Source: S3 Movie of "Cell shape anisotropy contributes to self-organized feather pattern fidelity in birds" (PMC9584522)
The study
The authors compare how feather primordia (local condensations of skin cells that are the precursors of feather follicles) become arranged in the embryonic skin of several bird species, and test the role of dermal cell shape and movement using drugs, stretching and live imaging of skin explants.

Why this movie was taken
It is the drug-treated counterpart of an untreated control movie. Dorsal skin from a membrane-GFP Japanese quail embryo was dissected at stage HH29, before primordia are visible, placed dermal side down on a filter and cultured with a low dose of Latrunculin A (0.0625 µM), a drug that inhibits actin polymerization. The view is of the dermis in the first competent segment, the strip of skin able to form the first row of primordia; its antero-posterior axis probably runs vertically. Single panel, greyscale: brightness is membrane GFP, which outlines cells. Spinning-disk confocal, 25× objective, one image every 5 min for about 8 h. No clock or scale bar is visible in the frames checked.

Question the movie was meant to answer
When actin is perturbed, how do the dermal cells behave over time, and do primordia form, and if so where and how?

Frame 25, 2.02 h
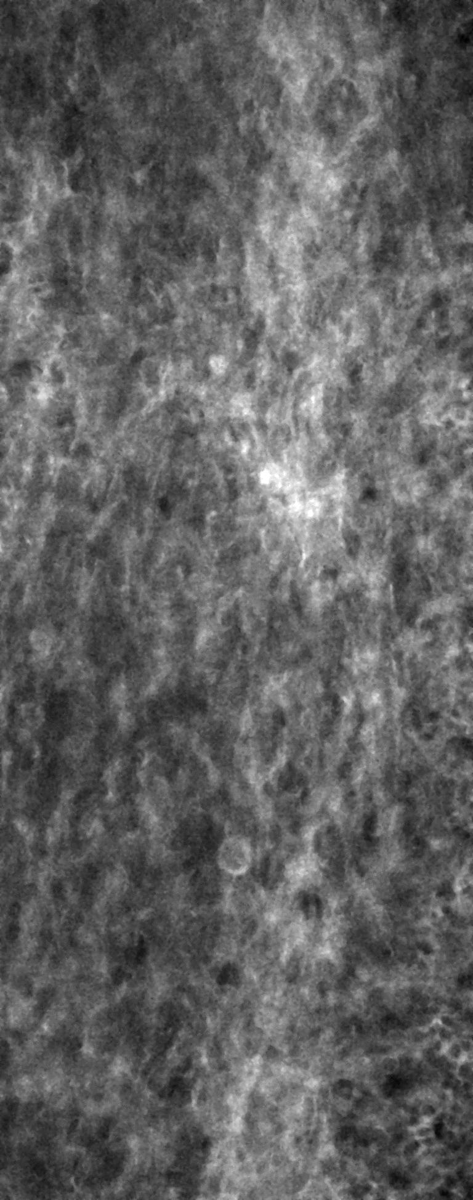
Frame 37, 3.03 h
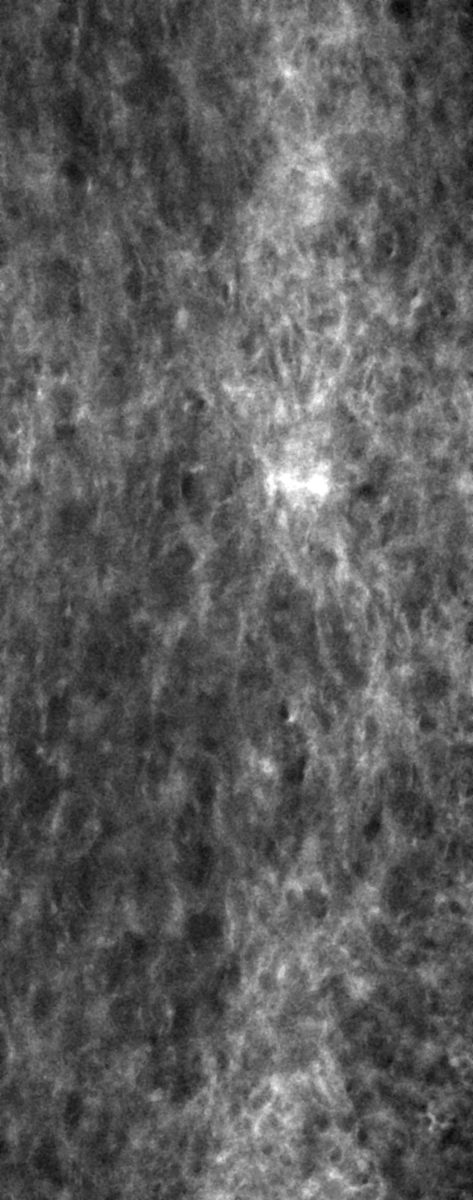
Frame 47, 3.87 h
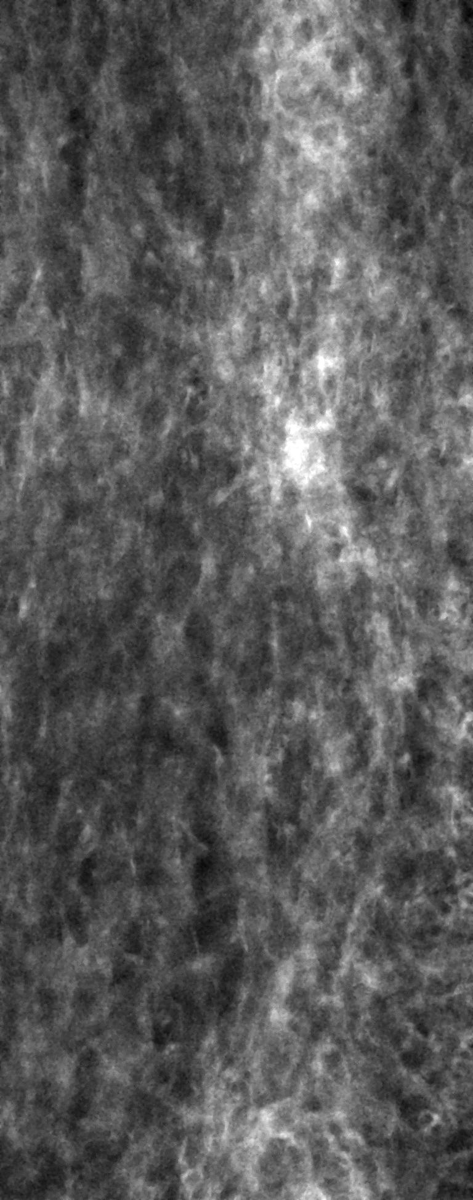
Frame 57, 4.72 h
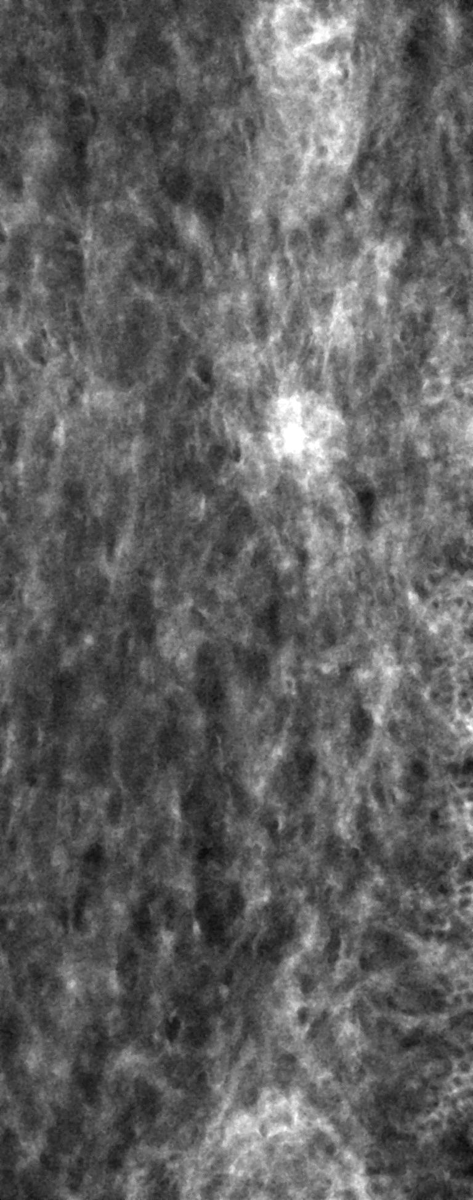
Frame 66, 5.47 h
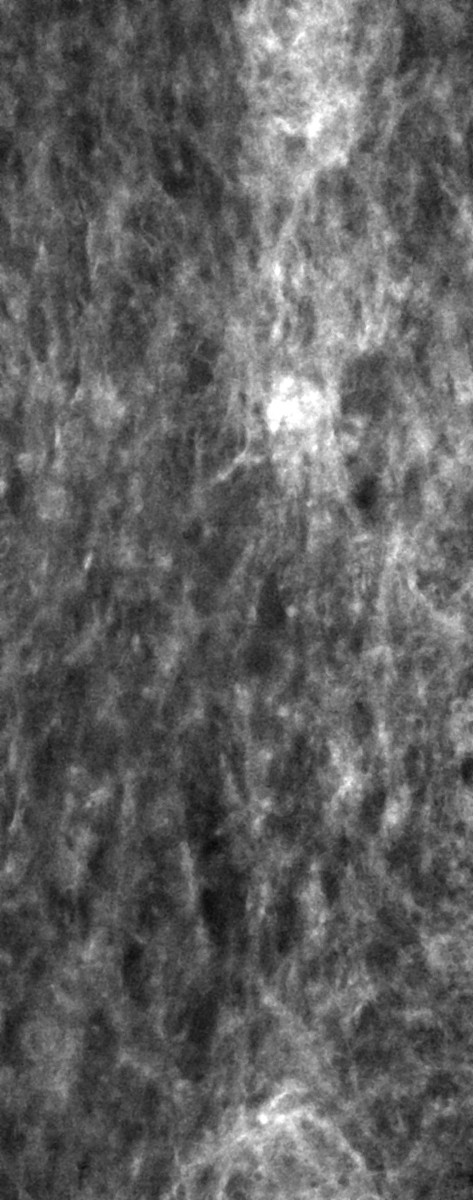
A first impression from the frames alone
Two nodes of the tract move anteriorly together at nearly constant separation, as if the tract slides like a rod past its flanks. Seen: a second, fainter node with converging strands lies in the anterior tract at about 2.7-4.0 h. By eye from the contact sheets, it and the central focus both advance between 2.7 and 3.9 h while the distance between them changes little. A small membrane-poor pocket beside the focus barely moves, drifting slightly the other way. Inference: at this stage the focus may be carried by the whole anterior tract, pulled or pushed from outside the view, rather than migrating alone or closing on the anterior aggregate. That implies shear between tract and flanks. Explant relaxation or a depth-dependent drift is an alternative.

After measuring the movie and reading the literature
Two forming feather spots ride forward together
In one drug-treated quail skin explant, two nascent feather spots drift the same way at nearly constant spacing for about 2.75 hours, carried by a band of tissue that flows faster than the skin on either side, although that skin also moves and the band stretches at its rear.

The first reader saw two bright nodes in the axial tract of Latrunculin-treated quail dermis advance together and proposed that the tract slides like a rod past its flanks. Three tests it needs could not be run: z-stacks, a wider field, and a second drug-treated movie. The evidence is one node pair in one explant.

The shared motion is real. Repeated template tracks keep the nodes 311-334 px apart from frame 33 to 66 while both move about 70 px anteriorly, and texture between them travels too. Against this, brightness gives a slowly narrowing gap, from 313 to 291 px by frame 55 and 305 to 290 px over frames 48-66; the nodes do close after that. The focus brightness thus gains slightly on the tissue carrying it. The upper node is diffuse and less certain after about frame 47.

The flanks are not still. Near the nodes the tract moves at 21 then 27 px/h, the left flank at 9 then 11, the right at 15. The anterior tract outpaces both flanks in 5 of 5 windows from frame 36 and in none of three earlier ones; in the posterior half it does so in none of five from frame 36. Speed changes gradually across the width, unlike a synthetic rod, and the tract stretches 4.7% per hour behind the focus. This is graded flow with anterior shear, not a rod. The 'stationary' pocket misled: it changes shape while texture there advances.

The untreated segment also flows anteriorly. Its anterior tract outpaces both flanks in 3 of 5 windows from frame 36, by less (mean difference 1-6 against 10-18 px/h). One control window reached 12 px/h on one side. A drug effect is therefore possible but untested, at one movie against one. The un-patterned movie has no net flow. The cause is untested; quail explants retract by about 10% on average, and flank depth may differ.

The paper marks two nascent primordia and plots positions from tref, but not shared translation or tract-flank shear. Its fixed LatA figures do not bear on flow. Its S20B fusion snapshot still shows two bright nodes with one mark between them, which may reflect mask merging, but I could not reproduce the detector.

Tissue-wide displacement and relocating aggregates in cultured feather tracts are known (PMC6383868). What is added is a modest case: antero-posterior co-transport of a node pair, with the flank difference measured.

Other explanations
1. Rigid rod past still flanks: disfavoured (0.05). Right flank moves at 55-70% and left at about 40% of tract speed; gradual profile.
2. Focus migrating alone, or nodes closing on each other: not the main motion in f33-55 (0.15). For it: brightness gap 313 to 291 px and true closure after f66. Against: texture separation 317 to 323 px.
3. Pure stage drift: rejected (0.02); opposite ends of one frame move differently.
4. Depth: flanks, especially the right edge with rounded cells, may be another layer, so part of the shear may be layer-to-layer. Not excluded (0.2); untestable here.
5. Drug-specific loosening of tract from flank: mean tract-flank difference from f36 is 9.7-17.5 px/h in LatA and 0.9-5.8 in S2, higher in 5 of 5 matched windows (averaged). But S2 shows the same sign, one S2 comparison reached 12 px/h on one side (f55-66), ranges touch (LatA 6.3, S2 7.7), windows are matched by clock and not stage, and it is 1 movie against 1 (0.2).

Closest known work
PMC9584522 (source, opened): same movie, two nodes, motility and displacement; lacks relative tract/flank flow and shared translation before tref.
PMC6383868 (opened at passages): nearest independent paper. Cultured chicken tract time-lapse with tissue-wide cell-density displacement towards the midline, relocating aggregates and unstable intermediates; its velocity kymograph compresses the antero-posterior axis. What is left as new: antero-posterior co-transport of one node pair at near-constant spacing, with a measured tract-flank speed difference.
PMC13226717 (opened at passages): cellular flows, including passive displacement, in chicken and quail skin; later bud and follicle stages.
PMC10553821 (opened at passages): movement of newly divided cells into condensates; no collective axial flow in the passages seen.

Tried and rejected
Blob tracking of the upper node (stalls at y~150). Dark pocket as flank reference. Coarse PIV (noisy, -35 to -40 px/h at y~160 beside -4 to -7 at y~210), replaced by forward-backward checked tracks. Stage drift as the whole cause. My earlier claim that S2 moves as a sheet: narrowed, since its anterior tract also outpaces both flanks in 3 of 5 windows from f36. Reproducing the paper's detector: failed. S1 as negative: mean -0.5 px over 23 frames, sd 5.6; its time step and scale differ. A check timed out during S2 and was completed with a slightly coarser grid in a check.

